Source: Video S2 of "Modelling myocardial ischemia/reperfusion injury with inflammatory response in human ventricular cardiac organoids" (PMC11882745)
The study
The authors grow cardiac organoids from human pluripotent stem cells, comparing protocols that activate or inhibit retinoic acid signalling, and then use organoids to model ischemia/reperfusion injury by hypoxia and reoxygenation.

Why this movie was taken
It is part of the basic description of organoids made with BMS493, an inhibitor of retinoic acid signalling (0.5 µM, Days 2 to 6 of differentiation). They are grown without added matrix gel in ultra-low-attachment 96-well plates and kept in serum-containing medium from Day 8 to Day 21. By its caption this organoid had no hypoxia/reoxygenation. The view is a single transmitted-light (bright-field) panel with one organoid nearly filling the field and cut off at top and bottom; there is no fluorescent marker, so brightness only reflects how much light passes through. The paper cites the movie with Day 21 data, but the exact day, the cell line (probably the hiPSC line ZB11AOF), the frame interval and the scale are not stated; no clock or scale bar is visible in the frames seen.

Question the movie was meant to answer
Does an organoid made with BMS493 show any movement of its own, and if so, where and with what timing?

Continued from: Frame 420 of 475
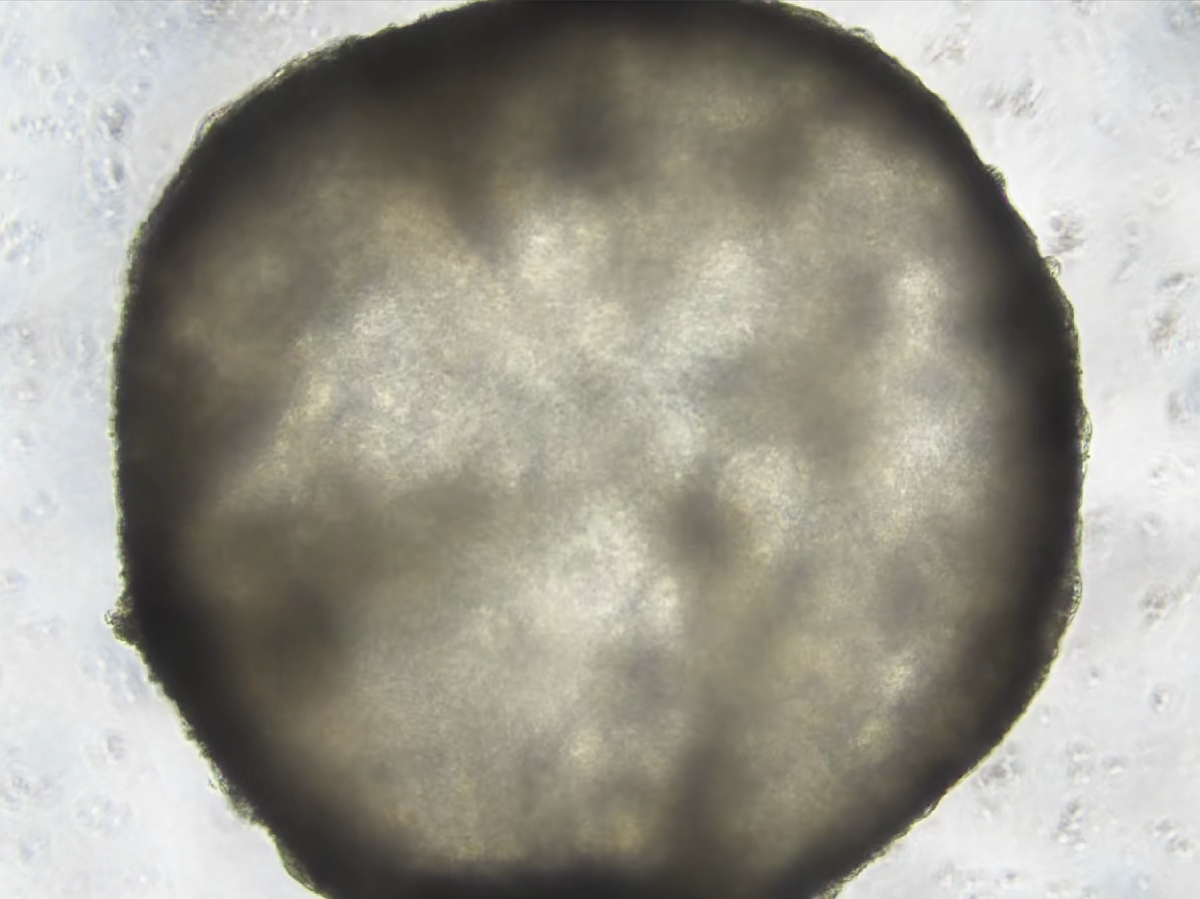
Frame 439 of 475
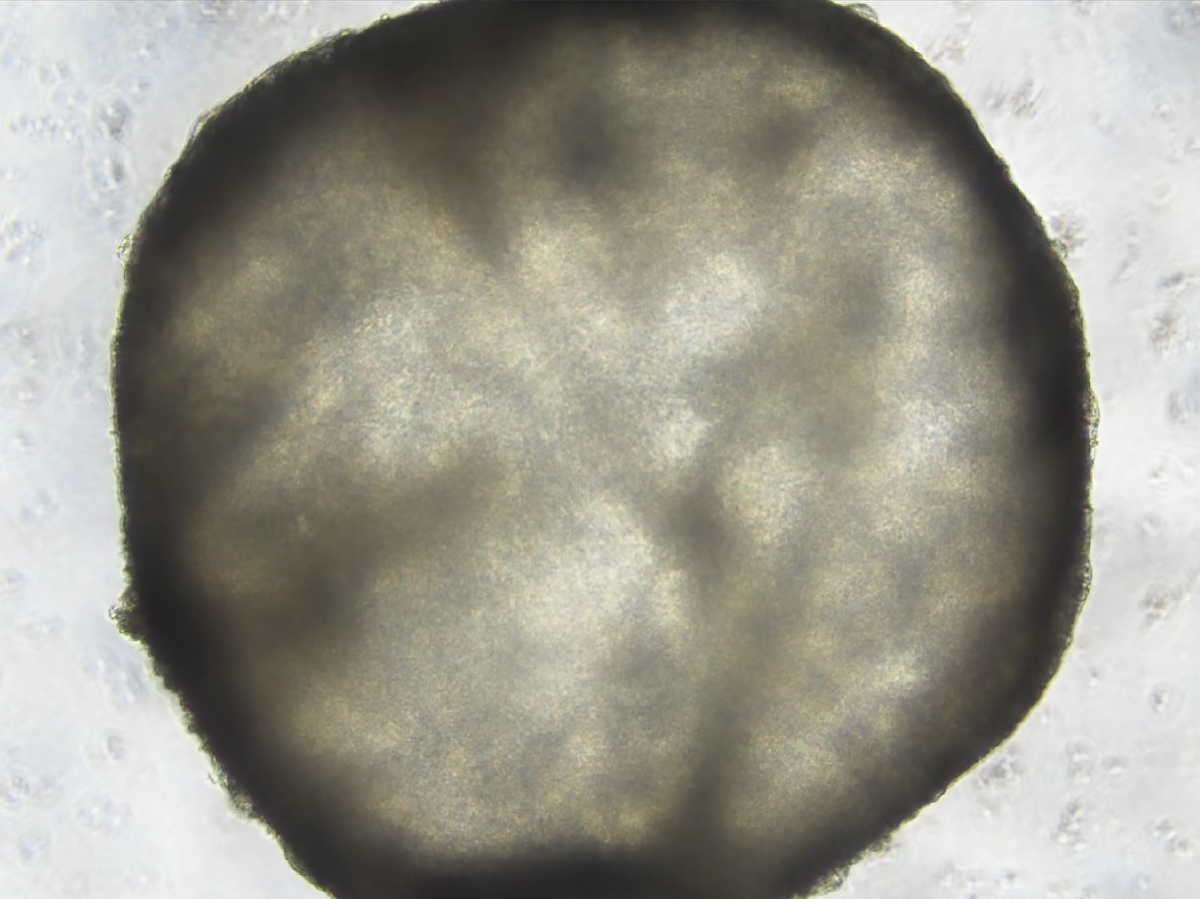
The organoid peaks and relaxes in its fifth beat, and the timing confirms that the quickening has levelled off. The usual flank goes in by about 0.7 percent of the organoid's width and is innermost near frame 424, putting this peak about 87 frames after the fourth. Peak intervals of about 91, 87, 86 and 87 frames therefore shorten at first and then hold.

The flank is back at its frame 420 position by about frame 429, then slows, ending just over one percent beyond it. The opposite flank moves nearly half a percent farther outward to about frame 426 and then edges back. Its clump slides along the wall by nearly two percent and mostly returns, so the body still rocks. Probably cardiomyocytes clear calcium during the faster return, leaving tissue recoil to dominate the slower part, under pacing that is now essentially steady.

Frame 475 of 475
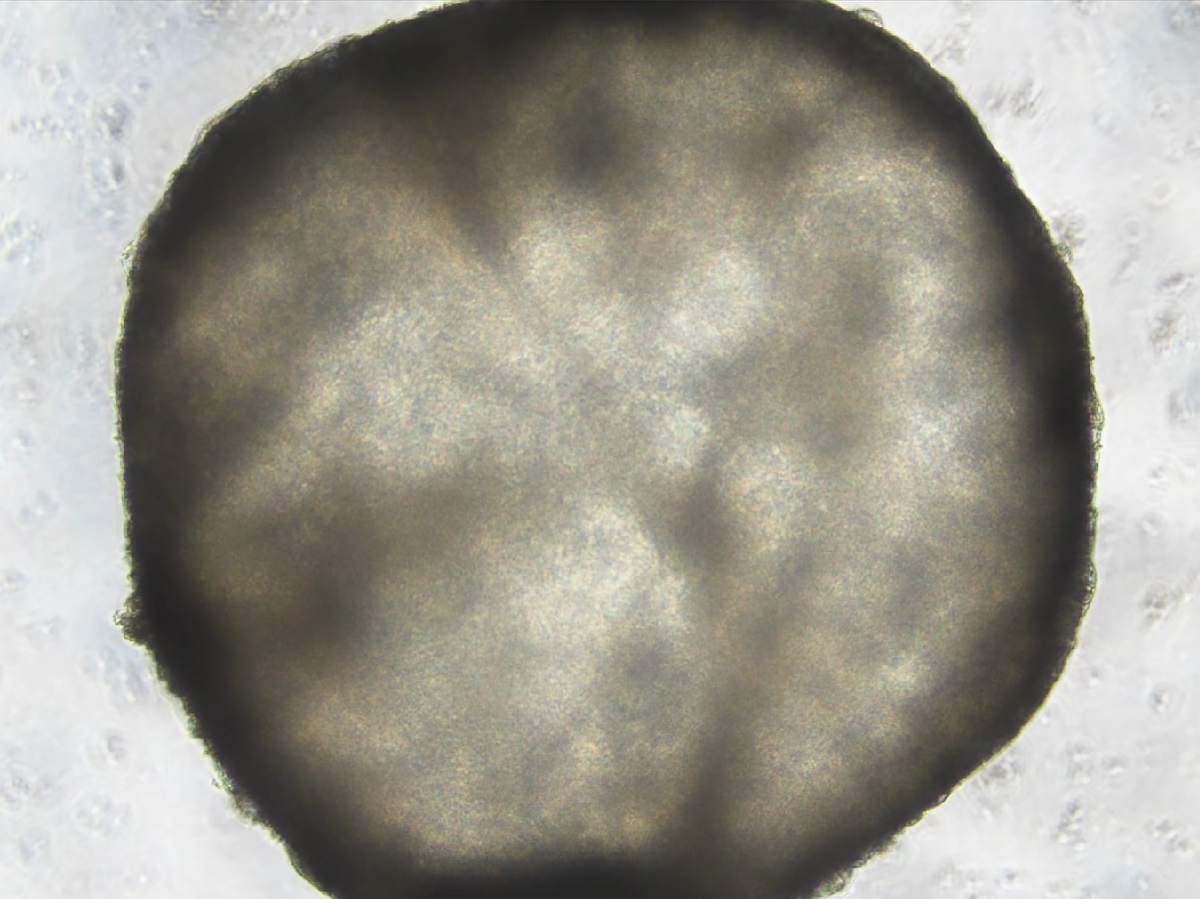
The organoid finishes recovering from its fifth beat and is resting when the movie ends. The flank that pulled inward creeps out by about 0.4 percent of the organoid's width, mostly by frames 451 to 457, while the opposite flank and its clump edge inward by about as much and the outside specks stay put. The unanchored body is therefore mainly sliding back, probably through passive recoil after the cardiomyocytes have released force. Little moves from frame 457 to 475; a sixth beat would be due near frame 502, so its absence is expected.

Across five beats, this BMS493 organoid contracts spontaneously about every 86 to 90 frames, with one flank and the interior moving together. A recurring pacemaker and gap-junction coupling probably explain this, but motion alone cannot locate the pacemaker, show chamber identity or establish pumping, and the unknown frame interval leaves the rate undetermined.

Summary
This organoid behaves as a spontaneously active, mechanically connected muscle. Probably, pacing cardiomyocytes reach threshold, gap junctions spread excitation, and calcium-triggered myosin force shortens the tissue. Five contractions begin near frames 65, 155, 243, 329 and 415. They peak near 73, 164, 251, 337 and 424. Beats come every 90, 88, 86 and 86 to 87 frames, so the rhythm is nearly regular, quickening slightly and then levelling off.

Each time, the interior changes first and the outline swells by about a quarter of a percent of the organoid's width. Then one flank pulls in, reaching about 2.4 percent eight or nine frames after onset. The flank bearing the clump moves outward by about one percent, so the unanchored body narrows by about 1.5 percent while sliding and rocking. Inner tissue deforms or tilts with it. The pulled flank is halfway back about seven frames after its peak, probably as calcium is cleared. The rest takes far longer, probably through recoil and drag, and the tissue rests before firing again. Peak excursion is almost identical in all five beats, so no weakening is evident.

The slight drift before about frame 30 was probably the tail of an unseen earlier beat. Matching it to later tails puts that beat's start near frame −30, about 95 frames before the first one seen. Resting width is unchanged at the end, and resting position shifts by only 0.1 to 0.2 percent, so no lasting deformation is evident.

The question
Yes: this BMS493 organoid moves by itself, and the movie answers that clearly. Repeated contraction with return, while outside specks stay still, is shown around frames 65–115, 155–212, 243–294, 329–376 and 415–457. Relative timing is also clear: five nearly regular beats separated by rests.

Location is answered only partly. Of the two flanks, the one away from the attached clump moves most. Inside, a dark mass near the clump-bearing flank moves farther still, about 3.5 percent, toward that flank. Sliding, tilting, depth and the cut-off ends prevent a map of active shortening. The pacemaker, chamber identity and pumping cannot be determined, and the unknown frame interval leaves the rate unknown. The paper's retinoic acid organoid also beats spontaneously, about every 120 to 124 frames of its own movie, but unknown frame intervals prevent comparing rates. One organoid, without an untreated comparison, cannot show what BMS493 changed.

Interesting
1. The organoid rocks and slides during beats instead of shrinking evenly. Muscle may be concentrated on one side, perhaps near the clump-bearing flank where the dark mass crowds toward the wall, drawing the far flank after it. Contact with the well may also bias motion. I am confident of the asymmetry, not its cause. Rotating the organoid and reimaging, then staining cardiac troponin T in cleared tissue, would separate these.

2. Interior changes precede the flank's inward pull by about three frames in all five beats, and the outline swells slightly in between. I am confident of the order, not its meaning. Excitation may start deep or reach there first, or muscle may shorten along the viewing axis and push the outline outward before the wall is drawn in; tilt remains possible. Fast calcium or voltage imaging by light-sheet microscopy would test this.

3. Pale, rounded regions shift and change shape with each beat, so presumed cavities may be compressed or merely tilted through focus. I am confident that they move, but unsure that they are cavities or change volume; their loss of fine detail during motion may be image smoothing. Optical coherence tomography could measure cavity volume through the beat, and tracer beads injected into a cavity could reveal fluid movement.

